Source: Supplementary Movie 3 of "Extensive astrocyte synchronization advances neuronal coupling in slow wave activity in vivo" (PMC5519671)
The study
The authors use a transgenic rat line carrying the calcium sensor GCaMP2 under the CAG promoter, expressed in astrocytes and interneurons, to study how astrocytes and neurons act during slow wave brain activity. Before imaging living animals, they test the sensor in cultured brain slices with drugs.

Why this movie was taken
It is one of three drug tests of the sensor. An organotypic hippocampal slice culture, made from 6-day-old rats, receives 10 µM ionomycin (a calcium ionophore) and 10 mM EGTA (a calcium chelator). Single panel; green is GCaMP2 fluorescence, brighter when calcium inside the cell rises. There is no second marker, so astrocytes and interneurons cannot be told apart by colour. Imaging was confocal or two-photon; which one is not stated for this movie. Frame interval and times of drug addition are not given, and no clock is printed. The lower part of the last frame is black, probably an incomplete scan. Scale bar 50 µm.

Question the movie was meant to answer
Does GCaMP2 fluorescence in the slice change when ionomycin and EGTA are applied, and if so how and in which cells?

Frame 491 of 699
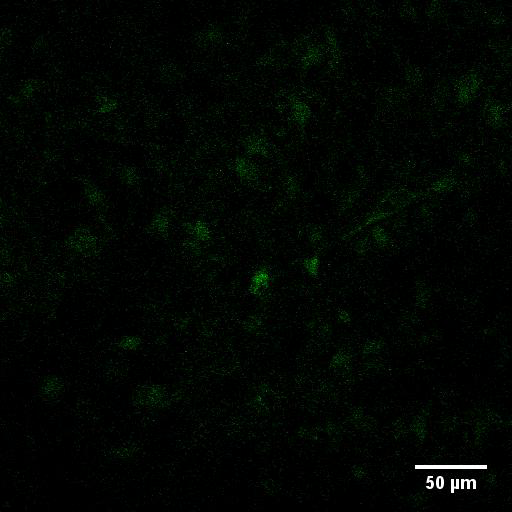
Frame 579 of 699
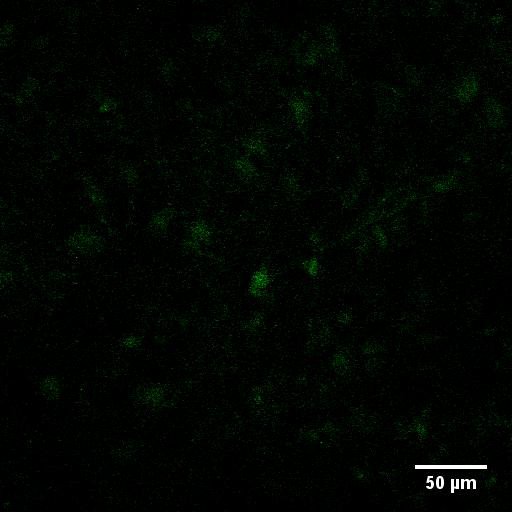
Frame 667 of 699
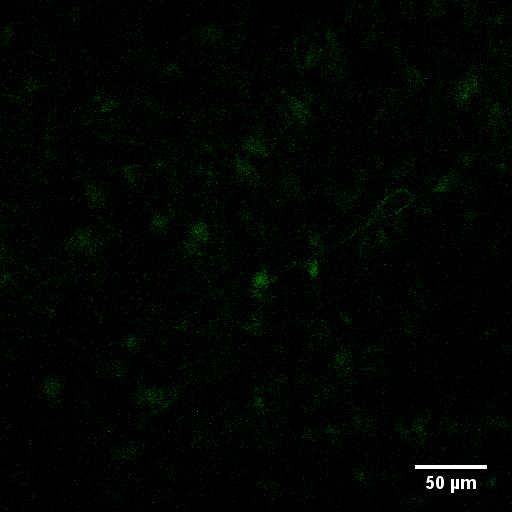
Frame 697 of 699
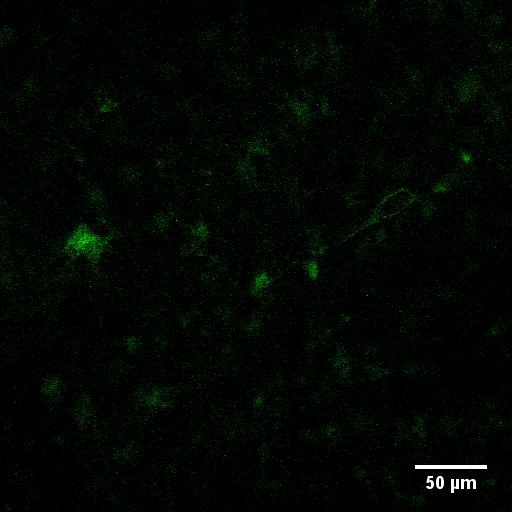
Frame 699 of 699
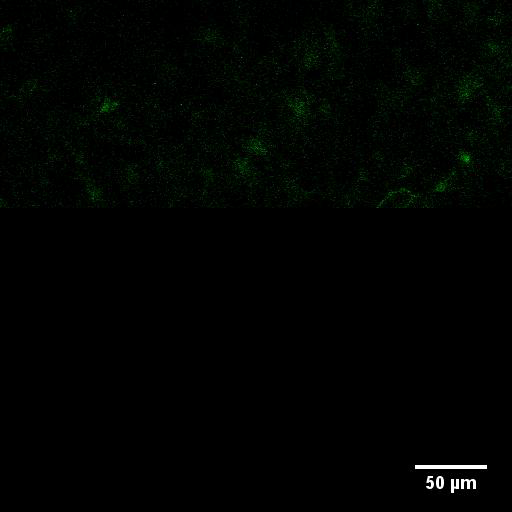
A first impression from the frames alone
One astrocyte-like cell regains a large calcium signal alone after a long depleted plateau. Seen: the cell is weak and steady through frame 679, then by 697 it is the brightest object in the slice and its short processes are visible again. Its neighbours barely change. The notes measured about a fivefold gain. Established: EGTA outside and ionophore in the membranes should leave little calcium to release or admit, so isolated recovery is not the expected end of this protocol. Inference: this cell may have kept a calcium store that releases late, sealed or restored its membrane transport, begun delayed calcium dysregulation before death, or been the first to feel a bath change. The strong signal also shows that its sensor survived, so bleaching does not explain most of its earlier loss.

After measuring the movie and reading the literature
Slice starts recovering calcium; one cell leads
At the very end of the drug test one bushy cell brightens about fivefold, but it is not alone: at least two distant cells brighten three-fold or more, and the whole slice begins to brighten within a few frames, as would be expected if calcium was coming back into the bath, which the movie cannot prove.

The cause cannot be tested from this file: there is no log of the perfusion, no clock and no second dye. An axial-focus test was tried and was too noisy to decide.

What is seen is clear. After a long dim plateau under EGTA, one bushy cell climbs fivefold over frames 679-697, in place and unsaturated, with its processes reappearing where they had been. It ends above its pre-drug brightness though below its ionomycin peak. The sensor in this cell had therefore survived, as the first reader inferred.

It is not alone. Seventy-two of 187 spots rise and none falls, against a median of 5 rising and 7 falling in 33 earlier plateau windows. Those windows are not always quiet: the worst has 31 spots rising, so the count alone would be soft evidence. Stronger are the large rises: 29 spots exceed 1.5-fold (worst earlier window 7), about 19 separate places after merging, and three separate cells exceed three-fold. One of these, about 390 pixels away, starts at the same frame as the bushy cell. The background rises in all four quadrants, without a gradient beyond 60 pixels, and the upper slice is brighter still in the cut-off last frame. Some spots, 42 of 161, barely change.

The simplest explanation is calcium returning to the bath. Slices were superfused with 1.6 mM calcium solution, and the paper's figure draws EGTA ending before ionomycin, beyond its plotted traces and from another field. With ionophore still present, returning calcium would enter cells and each would appear as it reached the sensor's range. That is inference. It meets part of the first reader's own refutation, not all: the log is missing and the movie stops before every cell has recovered.

The remaining oddity is order. The bushy cell and one distant cell lead the field mean by about four to eight frames. Neither ionomycin response size nor depth of EGTA loss predicts recovery. Brighter cells tend to recover less, and the bushy cell runs against that trend. Two early cells in one slice cannot support a mechanism, and their type is unknown.

The paper shows the rise and its reversal by EGTA, not this recovery. Glial recovery after EGTA depletion is already published in optic nerve, and the same rat line received the same drugs in heart slices. The other two movies lack these drugs; movie 2's tail has 16 of 206 spots up, none above 1.58-fold. I judge the finding ordinary and 'alone' wrong.

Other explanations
1. Cell-autonomous late release or dysregulation in the bushy cell, with a separate or later field rise: 0.12. For: earliest, largest, levelling off by 693 while the field accelerates. Against: (465,158), about 390 px away, has the same smoothed onset; no spot exceeded 2.3-fold over frames 430-660.
2. Signal spreading from the bushy cell (low-calcium glial signalling): 0.08. For: it leads. Against: no distance gradient beyond 60 px; simultaneous distant start.
3. Focus shift or mechanical disturbance: 0.07. Not excluded. Axial test by spot compactness (29 spots) was inconclusive: median change +0.012 but SD 2.28; artificial blur shifted it -0.17. Sharpness index near the vessel did not change (0.112-0.117) but had no positive control. Against: no sideways drift, 0 spots dimming, flat cells beside a five-fold riser.
4. Gain or laser change: 0.02 as the whole cause; ratios from about 1 to 5 in the same frames. May add to the faint background rise.
5. pH recovery as EGTA leaves: 0.03; could add to the uniform part, untested.

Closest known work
Nearest: PMC5585307 (opened): mouse optic nerve glia lose cytosolic calcium in zero calcium + 1 mM EGTA and recover rapidly on return to normal solution (controls 81 cells, 5 nerves); 2APB abolishes the recovery; shown also in identified astrocytes. Same: glial recovery after EGTA depletion. Differs: fluo-4, no ionomycin, known timing. Left as new: only the 4-8-frame lead and overshoot of one or two cells.
PMC4522653 (opened): same rat line, 10 uM ionomycin then 10 mM EGTA in heart slices; no recovery in passages read.
PMC2262942 (opened): GCaMP2 in neurons; the passages returned gave no Hill coefficient, so sensor steepness is not documented here.
PMC8021869 (not opened): store-operated entry in olfactory bulb astrocytes.

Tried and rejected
Rejected: scattered light (no gradient beyond 60 px), sideways drift, saturation, gain as sole cause. Not settled: axial focus. Predictors of recovery across 116 spots: ionomycin fold rho 0.03, EGTA depth -0.11, fall time -0.15, all not significant; ionomycin rise time -0.24 (p 0.009) and pre-drug brightness -0.32 (p 0.0004) weakly related: dimmer cells recover more, yet the bushy cell is bright, so it goes against that trend. Spot (94,271) lies about 32 px from the bushy cell and may be its processes; (85,402) is probably the same cell as (83,411). The earlier claim that null windows give only 0-10 spots up was too kind; 33 windows reach 31.

